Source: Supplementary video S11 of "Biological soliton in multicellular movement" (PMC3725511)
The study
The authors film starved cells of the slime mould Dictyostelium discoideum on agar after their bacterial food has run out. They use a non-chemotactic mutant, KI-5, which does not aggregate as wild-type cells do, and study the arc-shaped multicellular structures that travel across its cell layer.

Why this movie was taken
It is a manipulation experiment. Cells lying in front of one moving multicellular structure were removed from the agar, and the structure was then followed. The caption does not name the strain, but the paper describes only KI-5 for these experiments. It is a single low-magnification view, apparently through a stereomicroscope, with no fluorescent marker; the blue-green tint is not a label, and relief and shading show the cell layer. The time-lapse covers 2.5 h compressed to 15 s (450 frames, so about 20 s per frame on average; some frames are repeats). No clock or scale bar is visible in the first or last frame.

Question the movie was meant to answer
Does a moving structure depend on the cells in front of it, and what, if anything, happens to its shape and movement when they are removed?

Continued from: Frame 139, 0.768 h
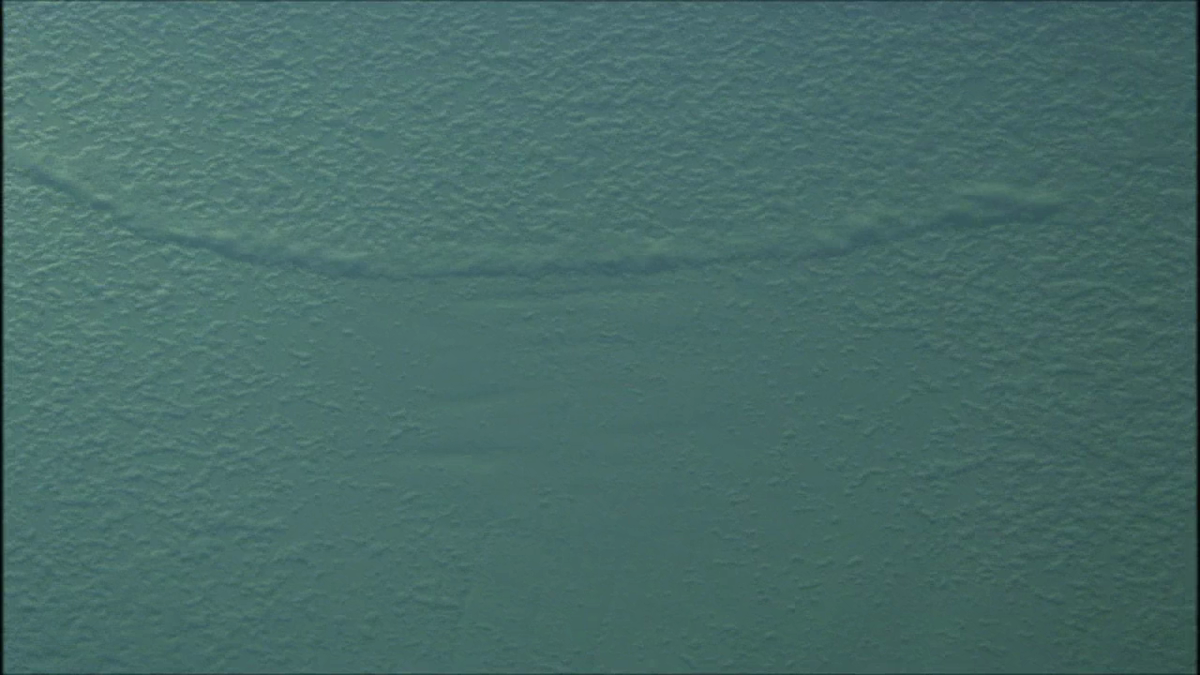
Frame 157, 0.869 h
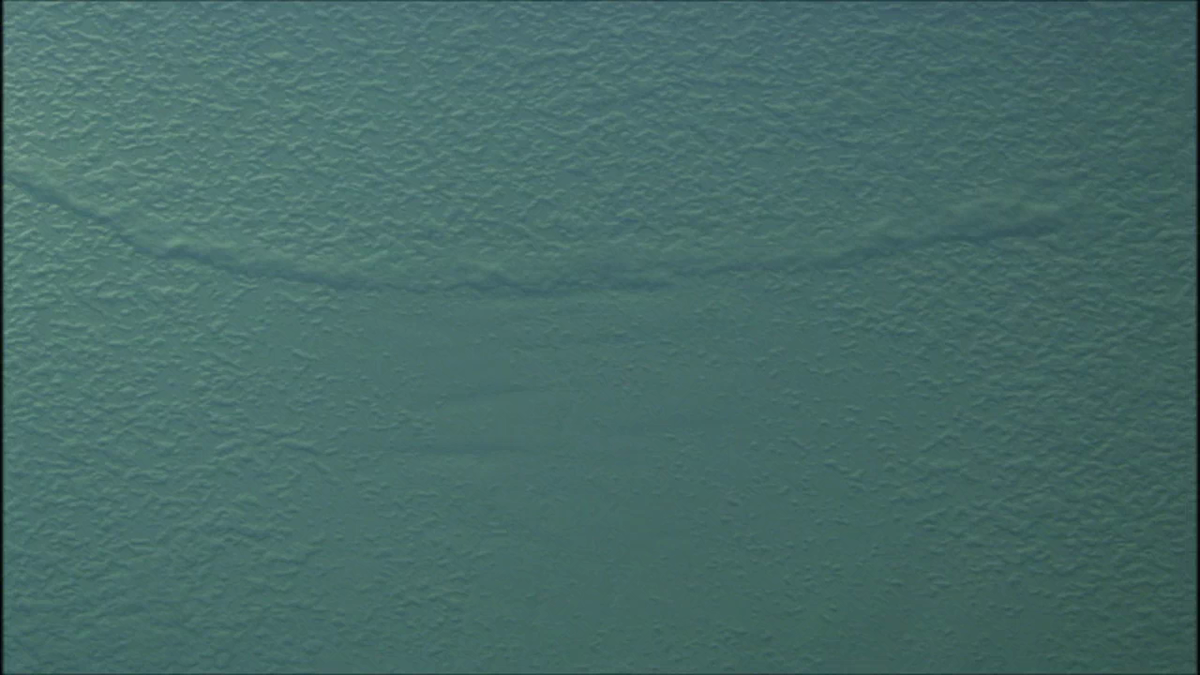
The band is advancing over the fringe of the barest agar as one joined group of cells, and its middle still keeps pace with both flanks. Loss of cells ahead has therefore not yet slowed it. The middle's relief is nonetheless low, with a thin, wavy leading edge, and it is falling most at the edge of the gap away from the junction, where the ground ahead is barest. The ridge there probably holds fewer piled cells, as expected if cells drop out behind without being fully replaced, but fading has reversed before.

The heaped cells at the junction have drawn out into a longer, lower ridge in line with the front and have kept up with it. This supports spreading of the pile, perhaps with its cells feeding into the band. On the opposite flank the ridge stays crisp, and on its outer part, where cells ahead are plentiful, cells have gathered into a local thickening that travels with it.

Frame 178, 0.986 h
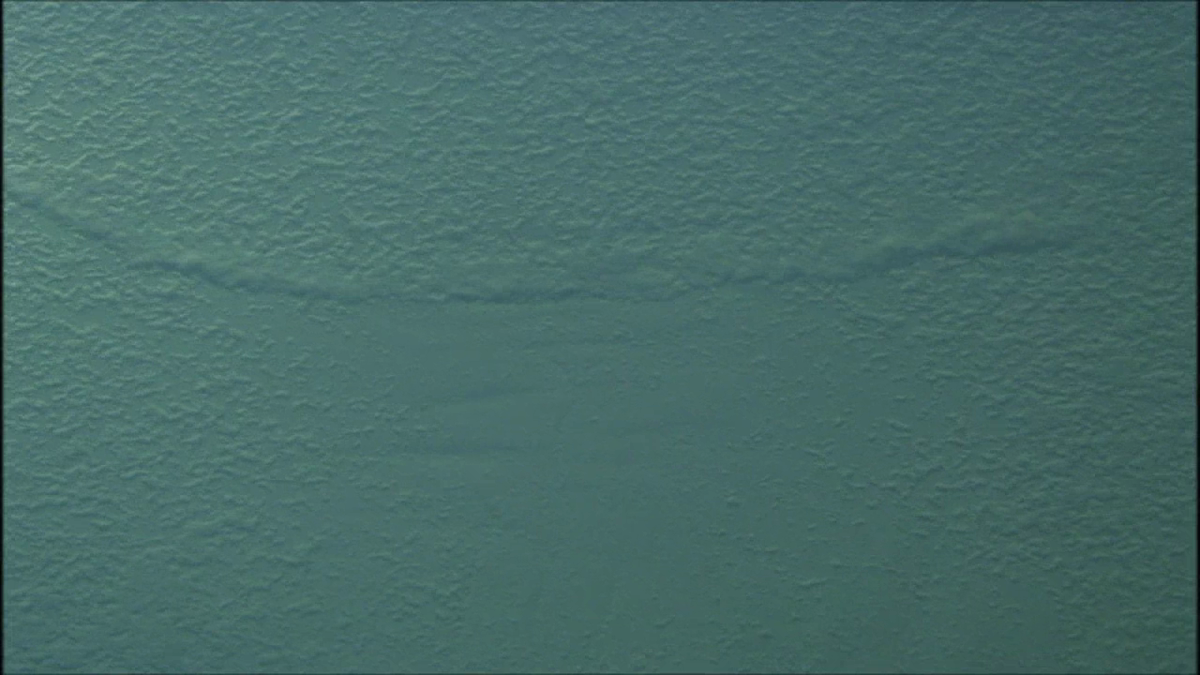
The band is still advancing as a connected group of cells, and its middle, over the bare fringe, still covers as much ground as the flank away from the junction. The ridge is nevertheless losing mass there. It is now thin across the middle, and at the gap edge away from the junction it has less than half its former relief, without the rebound seen in earlier weak stretches. Toward the junction its leading edge has become wavy and lobed. Small groups there are probably pushing ahead unevenly as fewer cells pile up to smooth the front. This fits gradual depletion without replacement, but the middle has not broken.

Cohesion has also weakened on the outer flank, where the ridge beyond the travelling thickening has faded into a soft, patchy band, so the crisp front now begins abruptly at that thickening. Dense cells lie ahead of it, so scarcity cannot explain this; cells may have been drawn into the thickening or dropped back into the layer. The same end has recovered before. At the junction, the drawn-out pile keeps moving and remains a robust ridge, so it has not simply dispersed.

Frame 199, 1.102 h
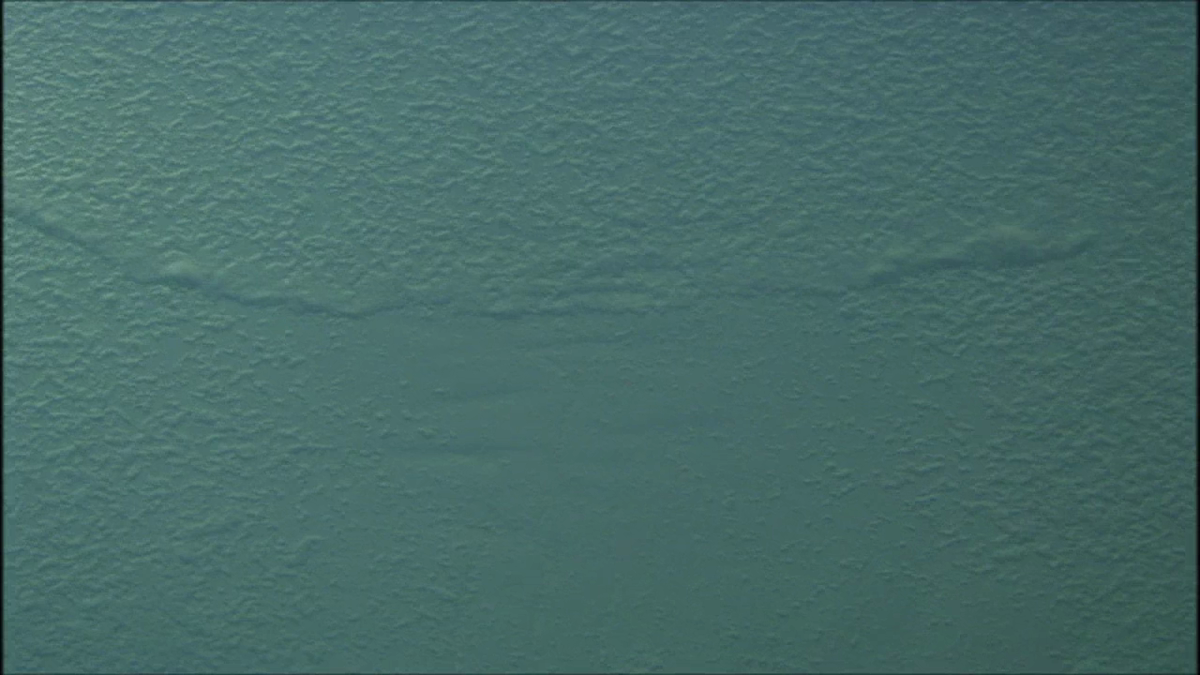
The band's middle is starting to come apart over the stripped agar while still moving, the clearest sign so far that it needs cells ahead. Its front was one thin wavy ridge; it now steps between segments, with a weak notch at the edge of the gap away from the junction and only a faint line toward the junction. Irregular folds lie behind the central segment, roughly parallel to the front. Several sit over scrape marks that have been fixed in the agar since the start, so they are weak evidence that cells are being shed there. The central segment has advanced about as far as both flanks, so what is failing first is cohesion rather than speed.

The outer end, over dense cells, has meanwhile re-formed a thin continuous ridge up to the travelling thickening, which is now more compact. Its fading was again temporary, probably because cells there can be replaced. The junction pile remains a robust, raised ridge. Earlier middle breaks healed, so this one may yet reverse.

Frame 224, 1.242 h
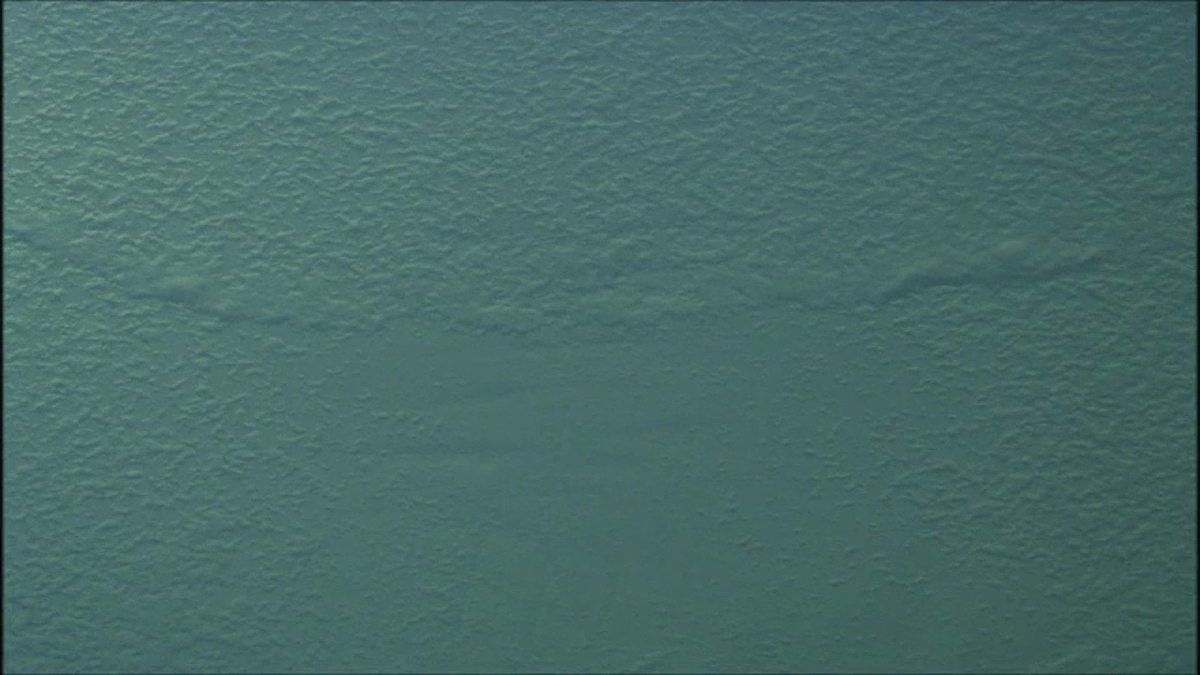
The band's middle is dissolving from a ridge into a loose cell layer as it moves a little farther onto the stripped agar, and for the first time it falls measurably behind the junction pile. Its stepped segments first become wavier, then break into a rough fringe of small clumps with almost no continuous leading line. The cells are still there, so they have probably stopped piling up and holding together rather than vanished. Its failure to heal strengthens the case that the band needs cells ahead.

The opposite flank is weakening too. The ridge between its thickening and the gap softens, and the ground ahead of that part is thinned, though less than ahead of the middle. Scarcity may therefore be spreading its effect outward along the front. It cannot explain the outer end, which fades first although dense cells lie ahead, nor clearly the travelling thickening, which flattens next; these look like the fluctuations seen before. The junction pile is lower but keeps the clearest front, with dense layer beside it.

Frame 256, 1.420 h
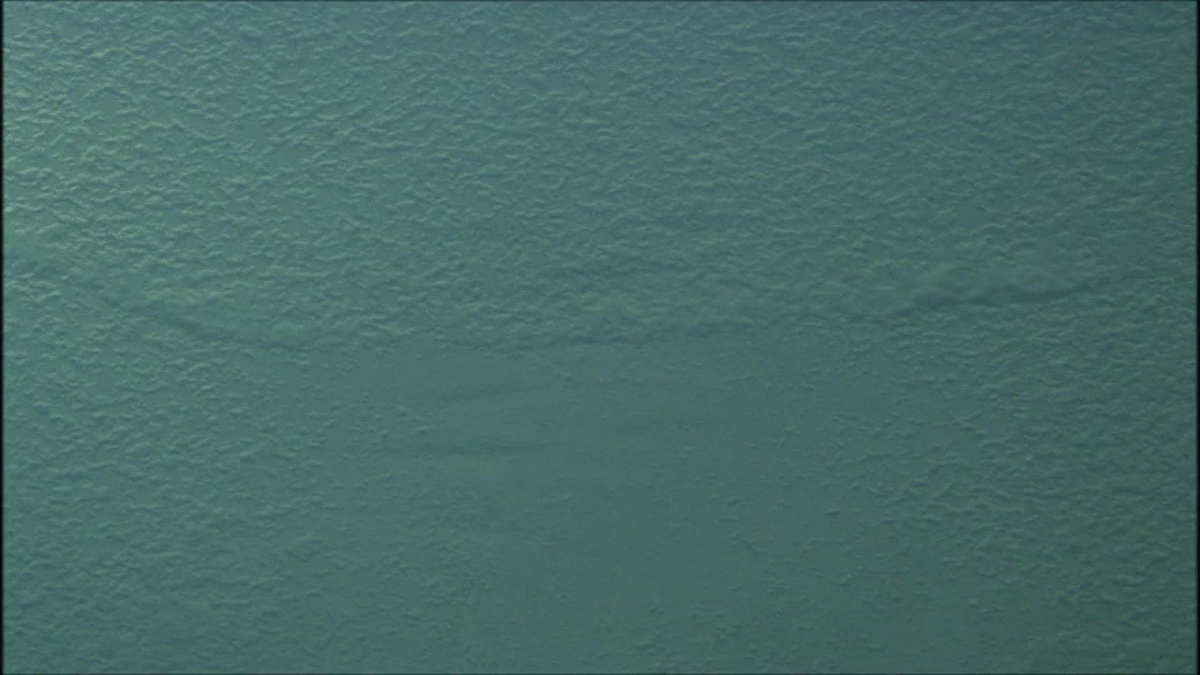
The band's middle has not rebuilt a raised ridge. Its cells still creep onto the stripped agar, but as the low, ragged margin of a loose layer that drops farther behind the flanks. A faint leading line has returned in parts, so my description of the middle as dissolving was a little too final. Because single amoebae also crawl onto bare ground, this advance no longer shows that the band itself is travelling.

The flank beyond the gap has become a smooth, thin line after its thickening briefly sharpens and then flattens. The line reaches toward the outer end and keeps advancing, but it is lower than before, and its gap-side part, which faces thinned ground, has sunk to about half its earlier relief or less. The collapse therefore seems to be creeping outward from the middle along this flank. The junction pile also moves forward but is lower and drawn out; with dense cells ahead, it keeps most of its relief. Loss of the ridge is thus strongest where cells ahead are fewest, which strengthens the case for dependence on them.

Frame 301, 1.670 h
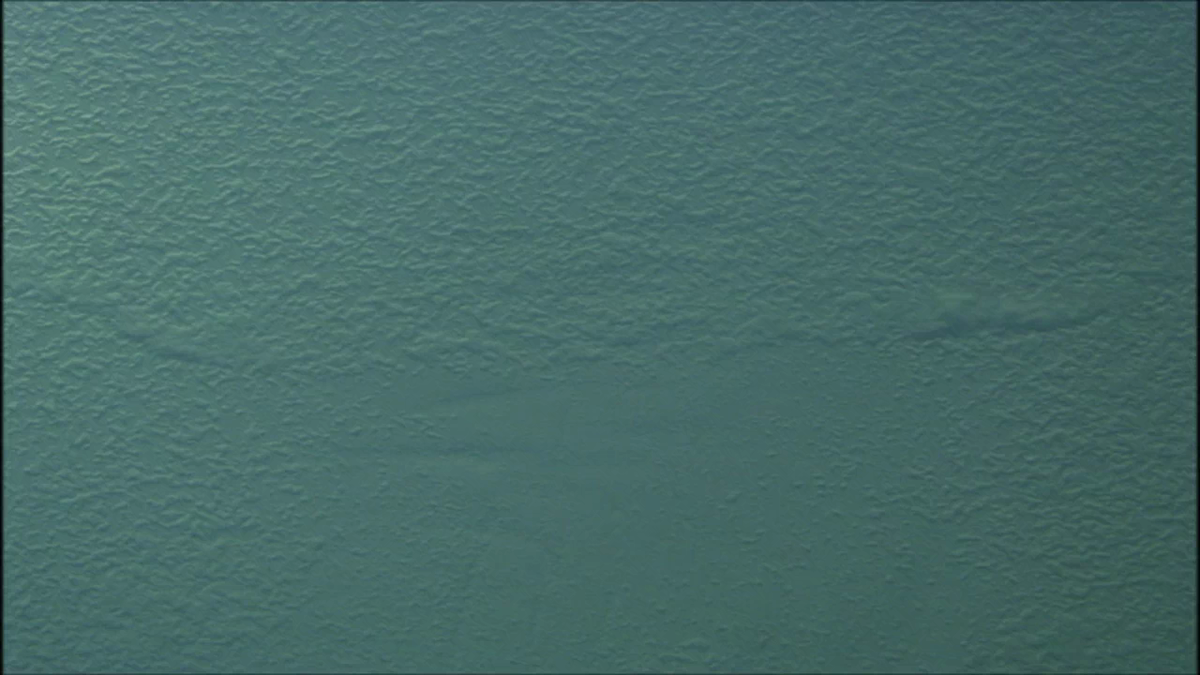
The band is now two surviving ridges on the flanks, with a low cell layer between them. Over the stripped agar, the middle's cells creep forward as a ragged margin and fall farther behind the two ridges. The middle has thus lost speed as well as relief. Only faint pieces of a leading line remain, and no raised ridge has re-formed. This is lasting, local failure, as expected if the band must keep meeting cells to stay piled up and moving.

The junction pile has rebuilt a thick, well-defined ridge, probably by gathering cells from the layer it is crossing. That reverses its earlier lowering. A thin line linked it outward for a time, then faded, so connections still fluctuate over intact ground. The opposite ridge keeps advancing at nearly its old pace but is shorter and fainter, having lost its gap-side end. Sparse cells ahead of that end are probably eroding the ridge from the gap outward.

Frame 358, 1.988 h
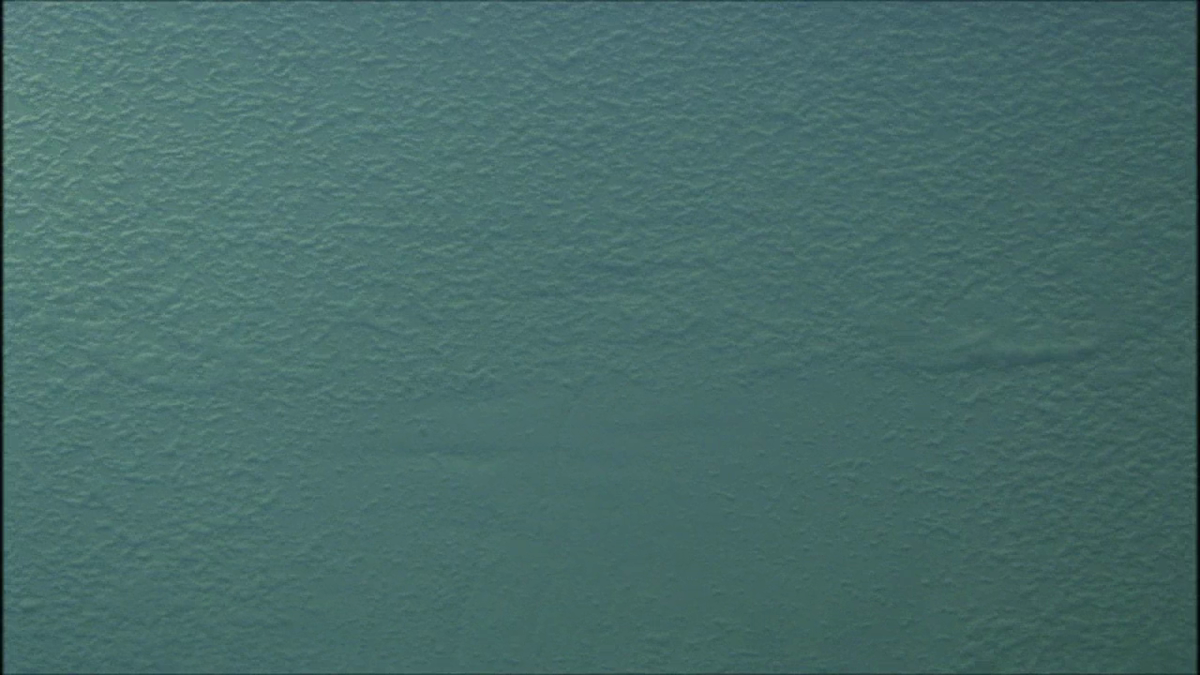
The band is now reduced to one distinct travelling ridge, the junction pile, because the opposite flank has sunk to a barely visible line. That flank first smooths into a thin line, then fades outward from the gap until only a faint trace still moves forward in the rough layer. Its cells have probably stopped piling up and dropped back among their neighbours. The gap-side part failed over thinned ground, so scarcity can explain it. The outer part faces a nearly normal layer, so its fading needs something more: perhaps a short fragment cut off from the middle cannot sustain itself, or this is another fluctuation.

The junction pile keeps advancing over the denser layer at an unchanged pace. It lowers, sharpens again with a brief thin extension toward the gap, then softens, so it probably still exchanges cells with the layer. The middle's cells creep forward about half as far, as a ragged margin with no raised ridge. Its failure remains consistent with dependence on cells ahead.

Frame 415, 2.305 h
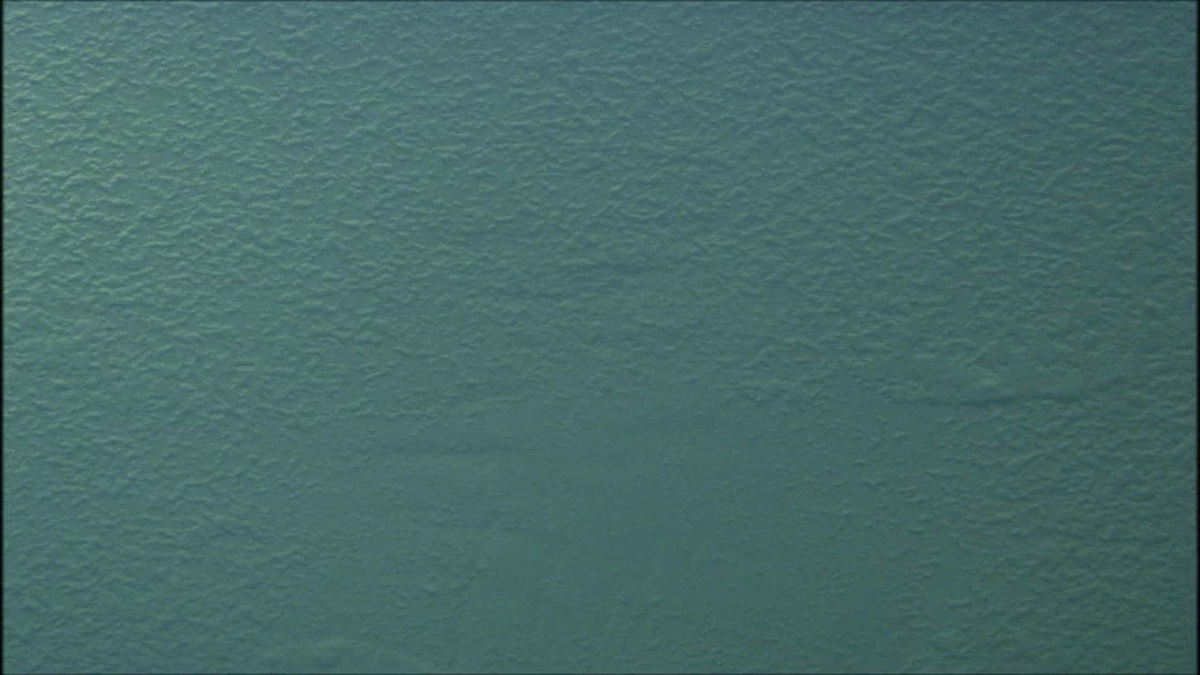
The junction pile, the last distinct ridge, is still travelling as a joined group, but it seems to be losing bulk. Its cells first draw into a sharp ridge that curves outward into the dense layer, then flatten to a low, thin line by the end, while the front keeps advancing steadily. Piling and forward movement therefore need not decline together. Its gap-side end now skirts sparse ground, so reduced uptake of cells could be thinning it, although this pile has rebuilt before.

The opposite flank loses its last faint line, which makes a brief fluctuation less likely there. The middle's ragged margin creeps forward at about half the ridge's pace or less and stays loose, fitting individual cells spreading rather than a recovered band. Some folds well behind it stay in place, as scrape marks in the agar would.

A second band appears beyond the gap from about 2.1 h. It enters as a smooth, arc-shaped rise and travels toward the stripped ground, opposite to the first band and at about the same speed. KI bands thus still form or travel on the far side of the gap, so the cells in this dish have not generally lost the ability.

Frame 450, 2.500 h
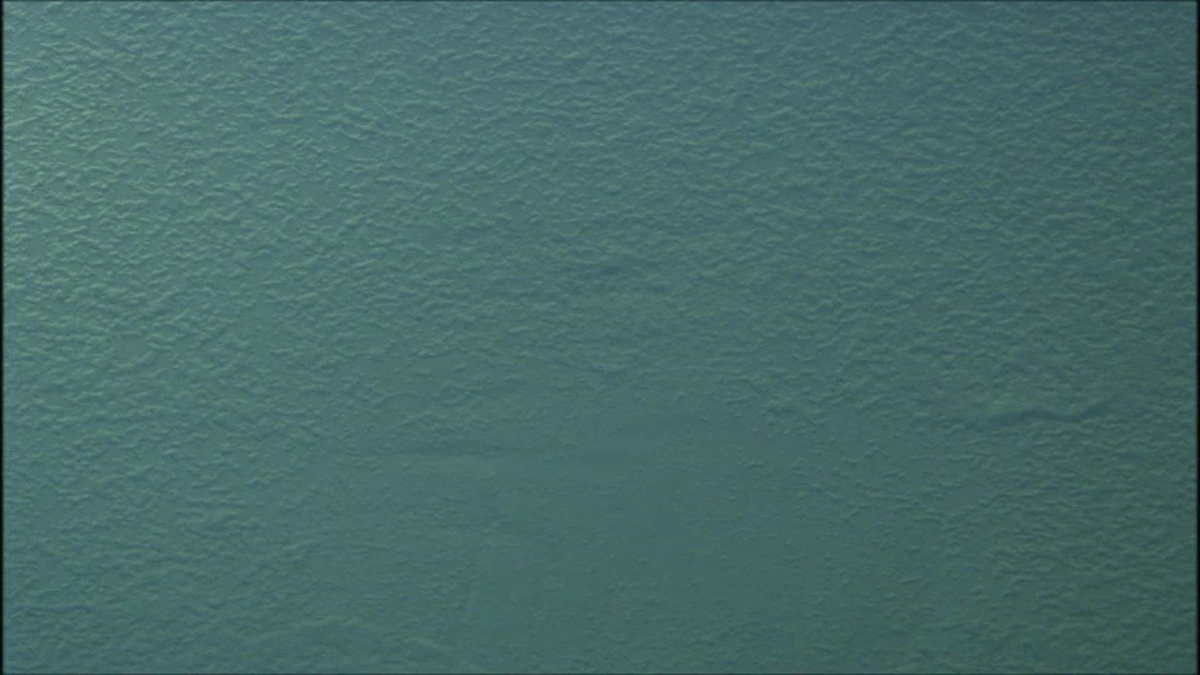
The junction pile is still a travelling band at the end, but it has become a short remnant. Its cells flatten until the front is hard to follow, then gather again into a clear, wavier ridge slightly farther forward. The pile has again recovered some relief, so its earlier thinning was not a steady decline. However, its gap-side end has faded into sparse cells, leaving the ridge only beside denser layer. This fits erosion where too few cells can be taken up, although dropping back or drawing toward the surviving part could also shorten it.

Over the stripped agar, the middle remains a loose, ragged margin with no rebuilt ridge, and the opposite flank has not recovered either. The band beyond the gap keeps travelling toward the stripped ground at a steady pace, so the losses are not a general arrest of band movement. The movie therefore supports a band that needs cells ahead to stay piled up and moving together, probably through local contact. It does not prove this, because the outer part of the opposite flank also faded over nearly normal layer, scraping may have changed the agar, and this dish has no unscraped control.

